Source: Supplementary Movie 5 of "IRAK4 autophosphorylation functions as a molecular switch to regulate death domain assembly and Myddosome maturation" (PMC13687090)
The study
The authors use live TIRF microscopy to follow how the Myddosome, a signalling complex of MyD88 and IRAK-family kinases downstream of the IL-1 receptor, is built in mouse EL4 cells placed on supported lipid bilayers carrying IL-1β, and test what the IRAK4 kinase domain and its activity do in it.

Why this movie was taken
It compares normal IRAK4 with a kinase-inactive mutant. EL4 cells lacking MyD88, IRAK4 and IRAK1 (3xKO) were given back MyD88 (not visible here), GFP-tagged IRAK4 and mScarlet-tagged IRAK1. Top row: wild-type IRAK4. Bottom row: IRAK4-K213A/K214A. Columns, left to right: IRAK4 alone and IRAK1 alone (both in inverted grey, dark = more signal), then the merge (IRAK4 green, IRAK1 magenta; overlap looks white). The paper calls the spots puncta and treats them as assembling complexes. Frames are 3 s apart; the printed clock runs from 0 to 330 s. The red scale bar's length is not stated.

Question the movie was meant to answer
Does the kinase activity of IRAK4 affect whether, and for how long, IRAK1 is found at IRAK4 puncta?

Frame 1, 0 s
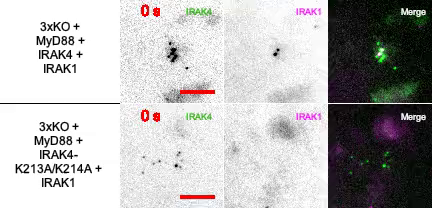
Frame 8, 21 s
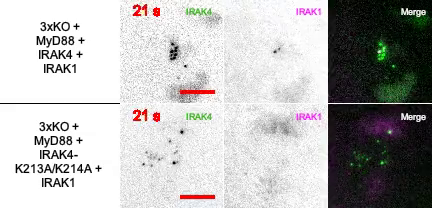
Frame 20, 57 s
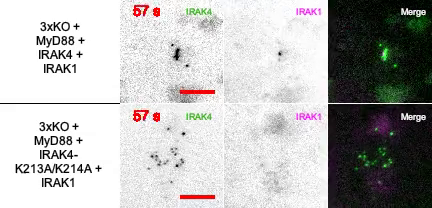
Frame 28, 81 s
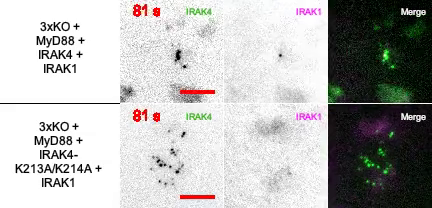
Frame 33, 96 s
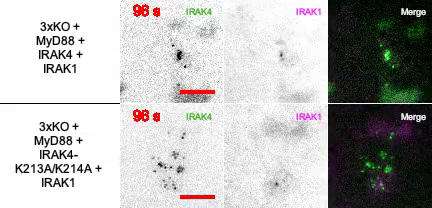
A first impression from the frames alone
Kinase-inactive IRAK4 builds a large, lasting scaffold that almost never holds IRAK1. Seen: wild-type puncta keep compact IRAK1 at one or more sites throughout, for one to almost three minutes per site. The mutant cell forms more IRAK4 puncta, with diffuse IRAK1 close by, yet its IRAK1 spots last one or two clear frames. Established: IRAK4 activity leads to IRAK1 hyperphosphorylation, often thought to promote its release. Inference: if activity mainly drove release, the mutant should retain IRAK1 longer, but the opposite appears. IRAK4 activity, autophosphorylation, or the conformation it sets may license stable IRAK1 docking. Only one cell per genotype is shown.

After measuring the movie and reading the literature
Kinase-inactive IRAK4 spots hardly ever hold IRAK1
In the one cell shown, enzyme-inactive IRAK4 still gathers into long-lasting spots at the cell surface, but its partner IRAK1 touches those spots for seconds instead of staying for a minute or more, which is the result the source paper itself reports.

Two tests the claim needs could not be run: IRAK1 expression cannot be matched because the rows have different display gain, and only one K213A/K214A cell is available.

Within those limits the observation holds. Among IRAK4 puncta lasting over 30 s, IRAK1 stays for at least 30 s at 7 of 15 in the wild-type cell and 0 of 47 in the kinase-inactive cell; displaced mutant tracks give 0 of 376. With the most permissive threshold it is 8 of 15 against 3 of 47, so 'almost never' is right and 'never' is not. Wild-type puncta are crowded, and displaced wild-type tracks score 19 of 120. Brief contact is less different: 12 of 15 against 11 of 47. IRAK1 spots tracked alone last up to 219 s in wild type; in the mutant the longest is 9 s, or 24 s with gaps bridged, and the clearest event is two frames, 93-96 s.

The mutant puncta are not simply young or dim: the gap remains after matching displayed IRAK4 brightness (43% against 1.0% of punctum-frames) and beyond 60 s of age (44% against 1.5%). Pasted wild-type IRAK1 spots are recovered 84-100% at half to full brightness, only 27% at a quarter, and fading is alike in both cells.

Other alleles agree, one field each: 0 of 56 without the kinase domain, 0 of 33 for D329A, and 32 of 52 for D329A with a phosphomimetic loop. Where IRAK4 is wild type, in Movie 2, IRAK1 is held.

The inference that activity permits docking, rather than chiefly driving release, is thus supported in EL4 cells. It is also the paper's own claim: the text and Fig. 3a-c legend give a three-fold loss for this mutant and cite this movie; inhibitor, pull-down and loop mutants follow. This example is starker than the ensemble. The molecular cause is not visible in the movie. Supplementary Fig. 6 adds a caution: mouse E-loop restores colocalisation while large IRAK1 assemblies look still scarce. The 'large scaffold' is not a mutant property in replicates.

In print, De Nardo and colleagues saw more IRAK1-MyD88 binding with an inhibitor in macrophages; the reason for the difference is untested.

A faint average IRAK1 excess at mutant puncta grows with IRAK4 brightness and resembles that in the kinase-domain deletion, so bleed-through is as likely as weak binding. Nothing in the main claim is new.

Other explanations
1) Poor sensitivity or display scaling: spike-ins are recovered 84-100% at half to full size, but only 27% at a quarter; about 3% as the whole explanation. 2) Less IRAK1 available in the mutant cell: diffuse IRAK1 is visible under the puncta, but levels cannot be compared across rows; about 15% that it adds to the size of the effect here; does not explain the inhibitor result. 3) Bleaching: similar 20% loss in both; about 2%. 4) Mutant puncta too young or too dim: brightness-matched 1.0% against 43%, older than 60 s 1.5% against 44%; about 2%. Brightness is in display units. 5) Activity mainly drives release: predicts longer IRAK1 stay in the mutant; opposite seen, under 5% in this system. 6) Misfolded kinase domain rather than lost activity: not testable for K213A/K214A in the movies; E-loop rescue of D329A and the inhibitor effect argue against; about 5%. 7) Mutation enlarges the scaffold: not supported. MyD88-IRAK4 stable fraction 25.07 against 24.68%, colocalisation 11.48 against 8.72%, P=0.699; more likely cell choice or landing stage.

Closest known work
PMC13687090 (opened): the same finding, in replicates, with most proposed follow-ups done; nothing in the main claim is left as new. PMC6166714, De Nardo 2018 (opened): same K213A/K214A mutant in macrophages, Myddosome formation intact, but inhibitor increased IRAK1-MyD88 binding; differs in direction, cell type, receptor and bulk pull-down. PMC8105725 (not opened): EL4 Myddosome imaging. PMC5460469 (not opened): IRAK4/IRAK1 activation biochemistry. Reference 10 of the source paper (not opened) is cited there as showing that kinase-inactive IRAK4 fails to bring in IRAK1.

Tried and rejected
Raw grey thresholds across rows: gains differ and chance peaks link. IRAK1 dwell gated on a detected IRAK4 peak: crowding shortens WT dwell (57-75 s), so IRAK1-only and per-IRAK4-track measures were added. Faint mean IRAK1 as a new finding: not separable from bleed-through. Larger scaffold as a mutant effect: against the paper's ensemble data. Movie 2 WT row as an extra WT cell: looks like the Movie 1 cell. Not possible: expression matching, more K213A/K214A cells, acute inhibitor washout.

